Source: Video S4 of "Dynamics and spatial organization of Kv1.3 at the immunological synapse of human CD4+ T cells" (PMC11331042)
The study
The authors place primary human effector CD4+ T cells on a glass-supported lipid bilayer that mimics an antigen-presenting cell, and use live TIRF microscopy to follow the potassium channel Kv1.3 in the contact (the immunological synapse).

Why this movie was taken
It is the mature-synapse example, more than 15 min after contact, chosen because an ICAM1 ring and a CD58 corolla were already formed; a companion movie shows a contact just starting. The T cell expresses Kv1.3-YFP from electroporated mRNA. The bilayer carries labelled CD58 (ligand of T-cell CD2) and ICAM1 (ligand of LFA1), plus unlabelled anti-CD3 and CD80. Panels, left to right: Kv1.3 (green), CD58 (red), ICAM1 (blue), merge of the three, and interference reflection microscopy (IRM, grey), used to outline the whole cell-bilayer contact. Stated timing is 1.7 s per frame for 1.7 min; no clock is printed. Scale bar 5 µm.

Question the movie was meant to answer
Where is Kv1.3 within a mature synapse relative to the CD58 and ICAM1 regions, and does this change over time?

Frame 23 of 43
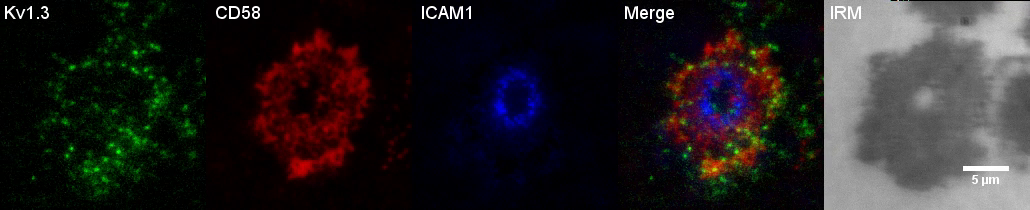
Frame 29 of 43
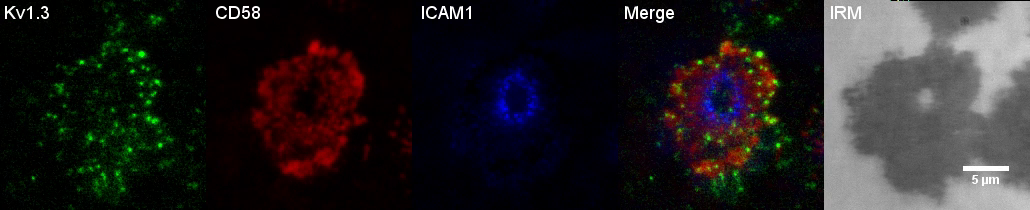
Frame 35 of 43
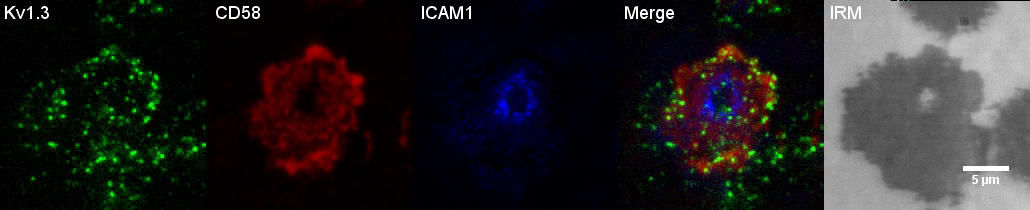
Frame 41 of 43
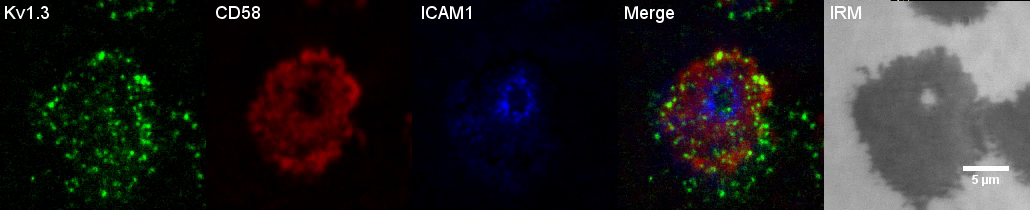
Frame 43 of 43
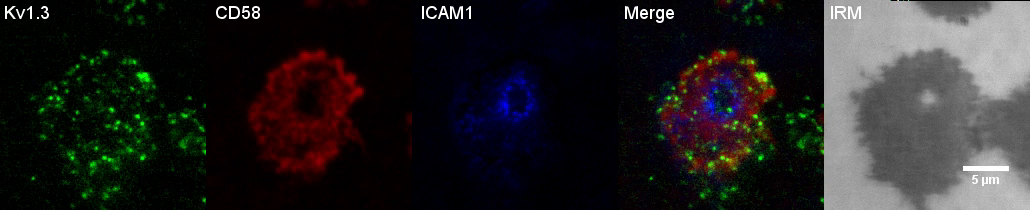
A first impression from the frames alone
A second, faint ICAM1 zone emerges on one side, outside the ring. Seen: early frames show essentially one sharp ICAM1 ring. From about frame 25 a weak, patchy ICAM1 signal with darker holes spreads below and to the far side, and from about frame 29 the ring is thicker and brighter on that side. It overlaps membrane that gained contact but little CD58. Inference: LFA1 may be holding this contact in a different, looser mode from the ring, giving complementary LFA1-rich and CD2-rich outer zones, or forming a lamella-like adhesive zone as the cell polarises. The notes mention weak outer ICAM1 but not its late onset or its match to the CD58-poor skirt.

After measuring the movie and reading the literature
New cell contact slowly gathers faint ICAM1
In one T cell, membrane that spreads outside the CD58 ring slowly gathers a faint excess of the adhesion ligand ICAM1 but little CD58, and this faint zone was already present at the start of the movie rather than appearing late.

The decisive tests of cause could not be made here: LFA1, F-actin and LFA1 conformation were not imaged, nothing was blocked, and there is only one mature synapse. What follows describes that cell.

The faint ICAM1 outside the ring is real, but it does not first emerge at frame 25. It is visible on an upper-left lobe in frames 1-4, almost goes as that lobe retracts, and returns to the left and below from about frames 11-16. Per area it is 1.6-fold bilayer in frame 1, 2.3-fold in frame 25 and 1.9-fold in frame 37, while skirt area varies more than tenfold. The proposed refutation, presence in frames 1-10, is met for the timing.

Aligned to IRM contact, ICAM1 rises from 1.2 to 1.9 times bilayer over about 14 s, with CD58 flat and nearby bilayer slightly falling. Grouped into separate patches, all 4 rise but only 2 clearly. Kv1.3-YFP, an independent sign of membrane arrival, has made 84 % of its rise within two frames, ICAM1 16 %. That argues against simple membrane proximity, autofluorescence or Kv1.3 bleed-through. Dark holes coincide with CD58-rich spots.

The thicker ring side is mostly one-sided retention as the ring shrinks: ICAM1 falls on both sides, less below. It is visible by frame 19.

Several results cut against a broad claim. Most skirt blocks lie within the brightest range of uneven bilayer. Some new contact re-covers membrane still carrying ICAM1. At broad scale, ICAM1 and CD58 become positively correlated in the late lower contact. In the nascent synapse, one large patch gains ICAM1, two small ones do not, and CD58 rises there sooner and proportionally more. Only fine-scale exclusion between the two ligands repeats in both cells. The paper's population radial averages show no outer ICAM1 shoulder, though averaging could hide a one-sided lobe.

I infer ordinary LFA1-ICAM1 engagement on a re-spreading lamella, as described for the lamellipodial edge, with CD2-CD58 still concentrated in the corolla. A looser LFA1 mode and polarisation are unsupported. What remains new is the timing of ICAM1 arrival beyond an established corolla in one cell. The source shows this cell in Figure 5B without remark in the passages read or an outer-ICAM1 plot. The corolla paper could not be opened, so priority is unresolved.

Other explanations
1) Background, contrast scaling or bleaching, about 5 %: values are normalised per frame and never-contact pixels fall. For it: the bilayer is uneven and most single skirt blocks lie within its brightest range.
2) Focus blur of the ring, about 3 %: profile is non-monotonic (f37 below: 1.6 dip then 2.4).
3) CD58 or Kv1.3-YFP bleed-through, about 2 %: negative fine-scale correlation with CD58, -0.03 to -0.33 with Kv1.3; Kv1.3 rises at contact, ICAM1 later.
4) Autofluorescence or membrane entering the TIRF field, about 5 %: Kv1.3-YFP, a marker of membrane arrival, has made 84 % of its rise two frames after contact, ICAM1 16 %. Slower arrival of cytoplasm or organelles is not excluded.
5) ICAM1 shed or left by the shrinking ring, about 15 % for the skirt, likely for the thick ring side: ring excess falls 37,470 to 15,869 units while the band gains about 5,800 and the skirt about 1,900 (f1 to f37). Early new contact already begins above bilayer (1.57), which favours carry-over there. The main below-cell patch starts at bilayer level (0.9), which does not.

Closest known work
Nearest opened: PMC5778112 (passages), stating that LFA1 associates with branched actin and arcs at the lamellipodial edge and moves inward to form the ring. Same: LFA1 engagement outside the ring. Left as new: IRM-timed ICAM1 lag on re-spreading contact beyond an existing CD58 corolla, in one cell.
PMC6156151 (passages): review, lamellar LFA1-ICAM1 ring inside a lamellipodium; no CD58.
PMC7049817 (passages): synapses lose symmetry with age; blocking LFA1-ICAM1 prevents polarisation; no CD58.
PMC7295915, PMC8218816 (passages): corolla lies between dSMAC and pSMAC, so membrane outside it is expected.
PMC5376635, PMC10776856, passages: LFA1 binding zones and nanoclusters; no CD58.
Not readable: PMC7611174 (corolla paper) and PMC4315248 (id from memory). The corolla paper may already show this.

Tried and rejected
Late onset at f25: rejected by f1-5. First segmentation let the corolla mask break and put ring pixels in the skirt; discarded for a check, checked by overlay. My earlier claim that S3 repeats with low CD58 is withdrawn: CD58 rises there too. My earlier 24 of 25 count is replaced by 4 patches. Kv1.3-ICAM1 link in the skirt: no steady sign, -0.36 to 0.33. Smoothed ICAM1-CD58 rho goes from -0.38 to about 0, and in the lower contact from -0.46 to +0.43, against simple complementarity at broad scale late on; probably the ring gradient (inference), since high-pass rho stays negative but weakens. In S3 smoothed rho is mostly positive, up to 0.44. Neighbour cells were cut off with straight limits, so late skirt areas are approximate.

